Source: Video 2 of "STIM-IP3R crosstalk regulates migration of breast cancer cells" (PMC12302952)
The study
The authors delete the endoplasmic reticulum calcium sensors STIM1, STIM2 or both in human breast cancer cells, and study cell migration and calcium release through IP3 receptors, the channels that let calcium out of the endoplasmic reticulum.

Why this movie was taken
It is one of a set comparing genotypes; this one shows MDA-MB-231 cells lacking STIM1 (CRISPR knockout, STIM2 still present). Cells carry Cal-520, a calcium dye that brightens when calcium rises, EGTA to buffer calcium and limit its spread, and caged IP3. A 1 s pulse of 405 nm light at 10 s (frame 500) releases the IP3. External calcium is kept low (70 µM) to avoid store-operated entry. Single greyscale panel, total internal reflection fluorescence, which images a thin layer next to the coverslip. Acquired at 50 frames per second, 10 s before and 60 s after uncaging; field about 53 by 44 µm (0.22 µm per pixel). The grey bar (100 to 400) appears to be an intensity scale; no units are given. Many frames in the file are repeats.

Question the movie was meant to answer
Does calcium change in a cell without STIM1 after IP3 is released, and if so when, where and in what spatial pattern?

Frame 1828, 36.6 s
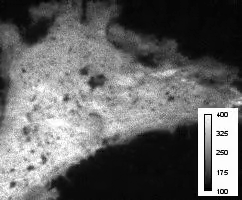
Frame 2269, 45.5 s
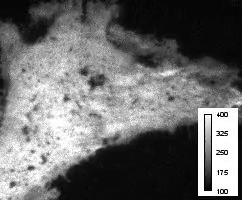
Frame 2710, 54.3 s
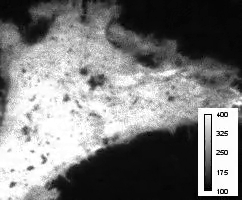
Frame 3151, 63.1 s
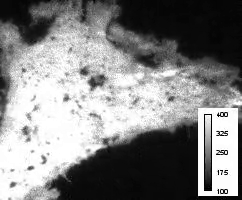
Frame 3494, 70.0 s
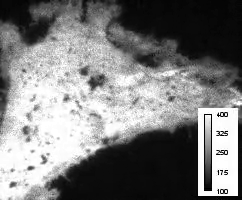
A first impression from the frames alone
The fastest late gain in cell-wide calcium occurs while local bursts disappear. Cal-520 climbs from a little over twofold to about threefold of rest between about 43 and 60 s, yet only about eight bursts are seen from 45.5 to 54.3 s and none afterwards. The unsaturated upper body and extension could still have shown a moderate flash. Puffs therefore cannot be the main late source. Diffuse release separate from puffs has been described in human embryonic kidney cells (PMC7253181). Here the gain accelerates very late, which also allows saturation of EGTA, weakening pumps or slow entry through STIM2. The choice between these is inference.

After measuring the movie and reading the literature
Calcium climbs again after local bursts fade
In one breast cancer cell lacking STIM1, calcium pauses and then rises across the whole cell about 35 seconds after the trigger, when the small local bursts have almost stopped; the paper already plots this and calls it diffuse release.

After IP3 is released in this one STIM1-null cell, calcium rises in two steps. From 12 to 31 s it climbs by 0.039 F/F0 per second amid many local bursts. It nearly stalls between 32 and 42 s (0.0095 per second), climbs again at 0.0525 per second from 43 to 60 s, peaks near three times rest, and falls. The late gain is the fastest, but only by about a third; the fivefold jump from the plateau is more striking.

The second rise is real. In pixels that never clip, the cell does not drift, texture contrast is constant and background is flat. All parts reach half of the late rise between 49.8 and 51.1 s, with no visible wave.

The bursts fade but do not vanish at once. Strong events fall from 40-56 per 6 s to 1, 0 and 0. I injected puffs of the cell's own early sizes into the late frames. Had the early rate continued, about 28 per 6 s would be found in unsaturated areas; 4, 7 and 0 were seen after 51 s. Against the reader's wording, at 45-51 s 14 were seen against 25.6 expected, so bursts still ran at about half rate as the rise began, and a few weak events exceed the control until about 63 s. Very small puffs are mostly missed.

What supplies the calcium is untested: this movie has no store reading, receptor block or zero-calcium control. Diffuse release through IP3 receptors is the best explanation. Loss of EGTA buffering could steepen the curve, substantially so if resting calcium were near 50 nM, but gradual loss does not explain a plateau followed by acceleration. Entry through STIM2 is unlikely, because STIM1-null cells show almost no store-operated entry even at 2 mM calcium. Pumps and mitochondria are untested.

The main point is not new. Fig. 5A plots a STIM1-null trace with the same plateau, second rise, peak and fall, very probably this cell. The Fig. 5 legend states that cell-wide calcium rises while localised release decreases, and the text calls it diffuse release. The same separation was shown in HEK cells (PMC7253181).

None of five other movies shows a comparable two-step rise, and only LM2-4 without STIM1 combines high calcium with fading bursts. What remains is the delay and near-synchrony of one cell's second step, which would need store imaging in many cells to matter.

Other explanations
1. EGTA running out (about 0.1 as main cause; plausible contributor). For: less free buffer steepens the rise. Against: assuming rest at 10 nM, Cal-520 Kd 320 nM and EGTA Kd 150 nM, EGTA is about 20-28% occupied at the peak and capacity falls 15-23% between F/F0 1.5 and 2.45. If rest were 50 nM (the paper's stated upper bound), capacity would fall by about half, enough for the 1.3-1.4-fold gain over the early slope. Gradual loss still does not explain a plateau followed by a 5-fold jump (inference).
2. Entry through STIM2 and Orai (about 0.07). For: 70 µM outside calcium is not zero. Against: store-operated entry is near zero at 2 mM in STIM1-null MDA-MB-231 cells (Fig. 1A, B, n = 77) and LM2-4 cells. Not tested in this cell.
3. Many small or residual puffs (about 0.1). For: a few weak events exceed the control, and sensitivity at 0.2 F0 is 30-47%. Against: 11 seen against 57 expected over 51-63 s; the paper's trace shows no clear late spikes.
4. Pumps slowing, or calcium returned by mitochondria (about 0.07). For: would be smooth and puff-free. Against: calcium falls after 61-62 s, so clearance works by then. Untested.
5. Focus, drift or display (under 0.02): excluded by a check within never-clipped pixels.

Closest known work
PMC12302952 (source, opened): same cell type and movie, very probably same cell plotted; global rise with falling puffs attributed to diffuse release. Left over: the plateau and near-synchronous second step are plotted but not discussed in what I read.
PMC7253181 (opened, passages; nearest independent paper): HEK and other cells, Cal-520, caged IP3, TIRF; puffs end before the peak while calcium rises by diffuse release, linked to partial ER depletion, with EGTA and zero-calcium tests. Differs: no STIM deletion; no plateau then re-acceleration in the passages read.
PMC8302619 (abstract only): KRAP licenses puffs and global signals; no STIM deletion.
PMC9971896 (abstract only): termination of individual puffs.

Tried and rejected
First burst detector with injection produced no output and was rewritten. Looked for a front or source site: none. Tested drift, focus, background, offset and EGTA occupancy, hidden puffs by fixed-size and amplitude-matched injection and by downward-excursion control, and the two-step shape in five other movies. Dropped the earlier statement that weak late events equal the false-positive rate: in unsaturated areas they slightly exceed it up to about 63 s. Injected puffs last one kept frame and use amplitudes of detected events, so the smallest puffs are under-represented. Only every sixth frame was available. Fig. 5A was compared by eye.

